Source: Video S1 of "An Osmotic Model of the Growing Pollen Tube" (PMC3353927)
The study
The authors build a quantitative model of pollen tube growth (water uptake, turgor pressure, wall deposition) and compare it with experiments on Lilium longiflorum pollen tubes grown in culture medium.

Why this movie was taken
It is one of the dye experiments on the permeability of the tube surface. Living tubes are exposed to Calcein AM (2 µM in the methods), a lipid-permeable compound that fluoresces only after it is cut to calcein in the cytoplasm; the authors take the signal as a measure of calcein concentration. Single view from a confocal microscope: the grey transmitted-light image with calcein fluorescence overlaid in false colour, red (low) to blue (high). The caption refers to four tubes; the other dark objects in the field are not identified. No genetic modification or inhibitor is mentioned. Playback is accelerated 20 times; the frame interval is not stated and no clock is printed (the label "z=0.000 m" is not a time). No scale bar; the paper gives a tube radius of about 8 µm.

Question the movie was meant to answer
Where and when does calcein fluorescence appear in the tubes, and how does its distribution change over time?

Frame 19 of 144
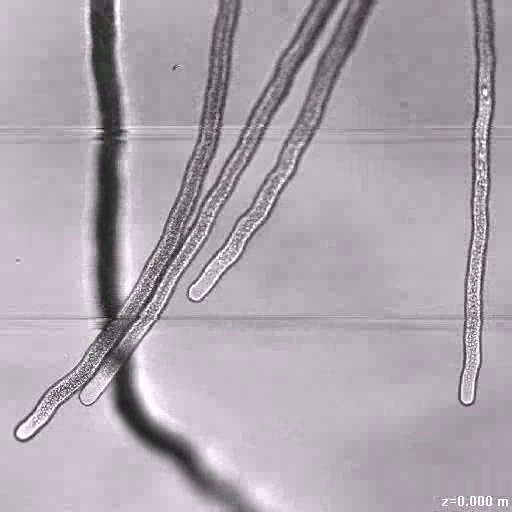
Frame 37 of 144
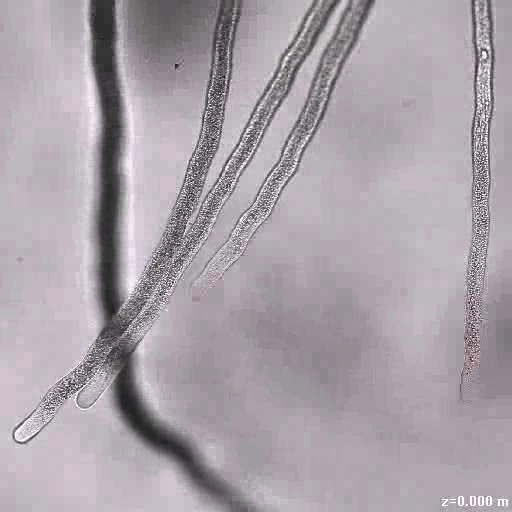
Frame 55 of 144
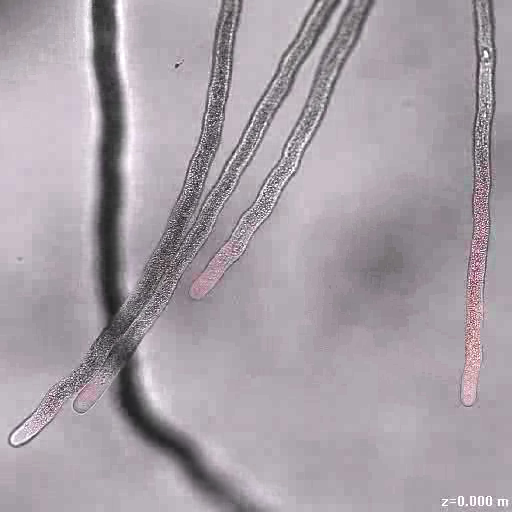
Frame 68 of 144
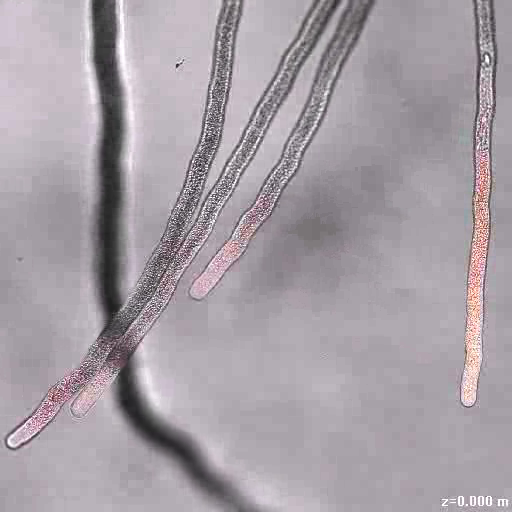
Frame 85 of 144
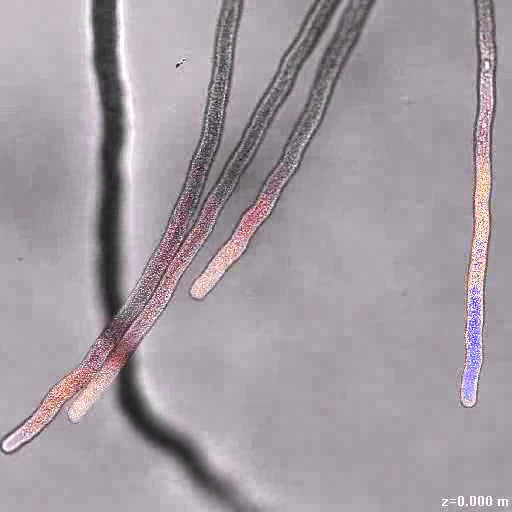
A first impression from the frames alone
Shank contents recoil rearward, decelerate to a stop, then creep back most of the way although the dome is nearly still. Seen: from about frame 21 the main bright inclusion moves rearward, fast at first and then more slowly, stopping near frames 37-41 about two and a half tube widths back. It rests until roughly frame 58, then drifts tipward fairly steadily and recovers most of the displacement by frame 144. The dome moves only a fraction of a width. This looks like a step response with slow recovery, not ordinary streaming. Inference: if the inclusions track the whole cross-section, volume ahead of them must have risen and later fallen while the tube length was nearly fixed. That could be net water entry at the tip side followed by loss, a pressure difference along the tube, or an unseen counterflow. A simple loss of volume at the tip would pull contents forward, not back. The movie could therefore hold an unplanned osmotic or pressure experiment, relevant to the paper's own model.

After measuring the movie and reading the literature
Pollen tube contents recoil when liquid is changed
In one film of four lily pollen tubes, just after the bathing liquid appears to be changed the grainy contents slide backward, most clearly in one tube by about two tube widths while its tip barely moves, and then creep forward again.

What could not be tested comes first. The paper has one movie, so there is no medium-only or untreated control; the osmolarity of the added liquid is not given; the grain end is out of view; and the tip zone cannot be tracked reliably, because injected recoil was recovered in only 2 of 3 front windows, by small margins.

The observation itself is right. Between frames 16 and 17 the dark debris field vanishes, apparently as the bath is changed. From frame 19 the bright inclusion of the right-hand tube runs rearward at up to 4 px/frame, slows exponentially (tau 5.5-5.8 frames), rests at about frames 38-58, then moves forward at a nearly constant 0.35 px/frame, recovering 79% of 40 px. About 3 px is a shared lab shift. In this tube the texture beyond 229 px moves rigidly with the inclusion across the width; wrong-time nulls show no such motion.

By a template-free test the shank moves rearward at frames 22-40 in 4 of 4 tubes: 7 of 7 windows, 6 of 6, 7 of 9 and 9 of 10. But only 1 of 4 shows the clean step, rest and return. Two tubes are still moving back while the right tube rests, template fits in Cm and B are weak, and the right tube's return speed matches its forward drift before the change, so no elastic recovery need be assumed. Growth slows or stops at the same time.

The reader's geometry is sound: contents moving back behind a fixed dome need added volume in front, a narrower front, or clear fluid slipping forward. The movie does not choose. Water entry is possible, but under the paper's permeability and area even pure water gives about 70 um3/s against 300-930 needed; a wider entry zone cuts the gap to 1-3 fold. These figures rest on inferred scale and frame time. The growth pause also opposes simple dilution, which the model predicts should speed growth (Figure 5). Sliding of a granular gel through clear cytosol is at least as likely. Tip plasmolysis fits poorly.

The paper does not report the recoil. Figure 8B seems to show this tube without comment. Osmotic reversal of cytoplasmic flow is known in Neurospora (cited), and osmotic swelling or shrinking of the pollen tube apex is also known (cited). What is left is a fast recoil in lily tubes at a bath change, and a warning that this dye-entry experiment includes an uncontrolled disturbance. A medium-only exchange of known osmolarity with a clear-cytosol tracer would decide.

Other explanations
1. Sliding of the granular gel after chemical, thermal or mechanical shock, with clear cytosol passing forward and no net volume change. About 35%. For: speed, growth pause, no dilution needed. Against: no counterflow seen in focus, but clear fluid would be invisible.

2. Elastic squeeze by a narrower front tube. About 10%. Needs a 5.6% radius loss. Width was smaller at frames 18-24 than at 5-12, which favours it, but rises during the recoil itself; both are confounded by focus.

3. Suction or another event at the grain end, outside the field. About 10%; it still needs volume made up in front.

4. Altered streaming (a temporary change in net direction or visibility of ordinary flow). About 8%. For: rest and speed differ between tubes, and the return matches the earlier forward drift. Against: one direction across the width and rigid motion of the rear shank in the right tube.

5. Tip plasmolysis as in Figure 9. About 5%. Dome outline fades at frames 28-42, but patchily; no retreating edge; dye reaches the dome by frames 40-45. Figure 9 retracts at about 0.17 um/s against about 4 um/s here (inferred scale).

6. Tube, stage or codec motion. About 2%: measured shift is about 3 px.

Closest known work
Nearest in kind: PMC6775453 (opened by passages). It states that Neurospora nuclear migration involves cytoplasmic flow and can be reversed by osmotic gradients across the colony (citing Roper 2013, not opened). Same: medium change reverses bulk flow. Different: hyphal network; here one film of single pollen tubes, with osmolarity unknown.

PMC3830494 (opened by passages): same group, lily tip plasmolysis with streaming videos in 0.8 M sucrose; slow, hyperosmotic, a gap forms.

PMC4127481 (opened by passages): cites Zonia and Munnik that hypotonic or hypertonic medium swells or shrinks the pollen tube apex; no plug recoil in the passages read. Zonia papers not opened.

PMC5371762 (opened by passages): inhibitor perturbations of lily tubes; no bulk recoil found.

PMC3353927 (source, opened): recoil not mentioned.

Left as new: fast rearward displacement of shank contents in lily pollen tubes at a bath change, and its presence in a dye-permeability experiment.

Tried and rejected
- Whole-tube sliding: rejected, wall and dish shift about 3 px.
- In-focus counterflow: not found in the right tube at 210-350 px, where the test recovers known motion with correlation up to 0.8.
- Wrong-time null: no recoil in right tube, Cm or B; A gives only weak alpha of -0.6 to 0.1.
- Front-zone boundary as evidence for tip-only entry: dropped, because injected recoil failed in 1 of 3 front windows and passed narrowly in the others.
- "Elastic" return: not claimed, because speed matches the earlier forward drift.
- Tip plasmolysis: no retreating edge.
- Width as a volume gauge: unusable.
- Recoil as carrier of the visible dye: recoil is over by about frame 40 in the right tube, when dye is first seen; later dye spreads rearward while the inclusion drifts forward.
- Late rim tracking in A, B and the right tube fails and was not used.

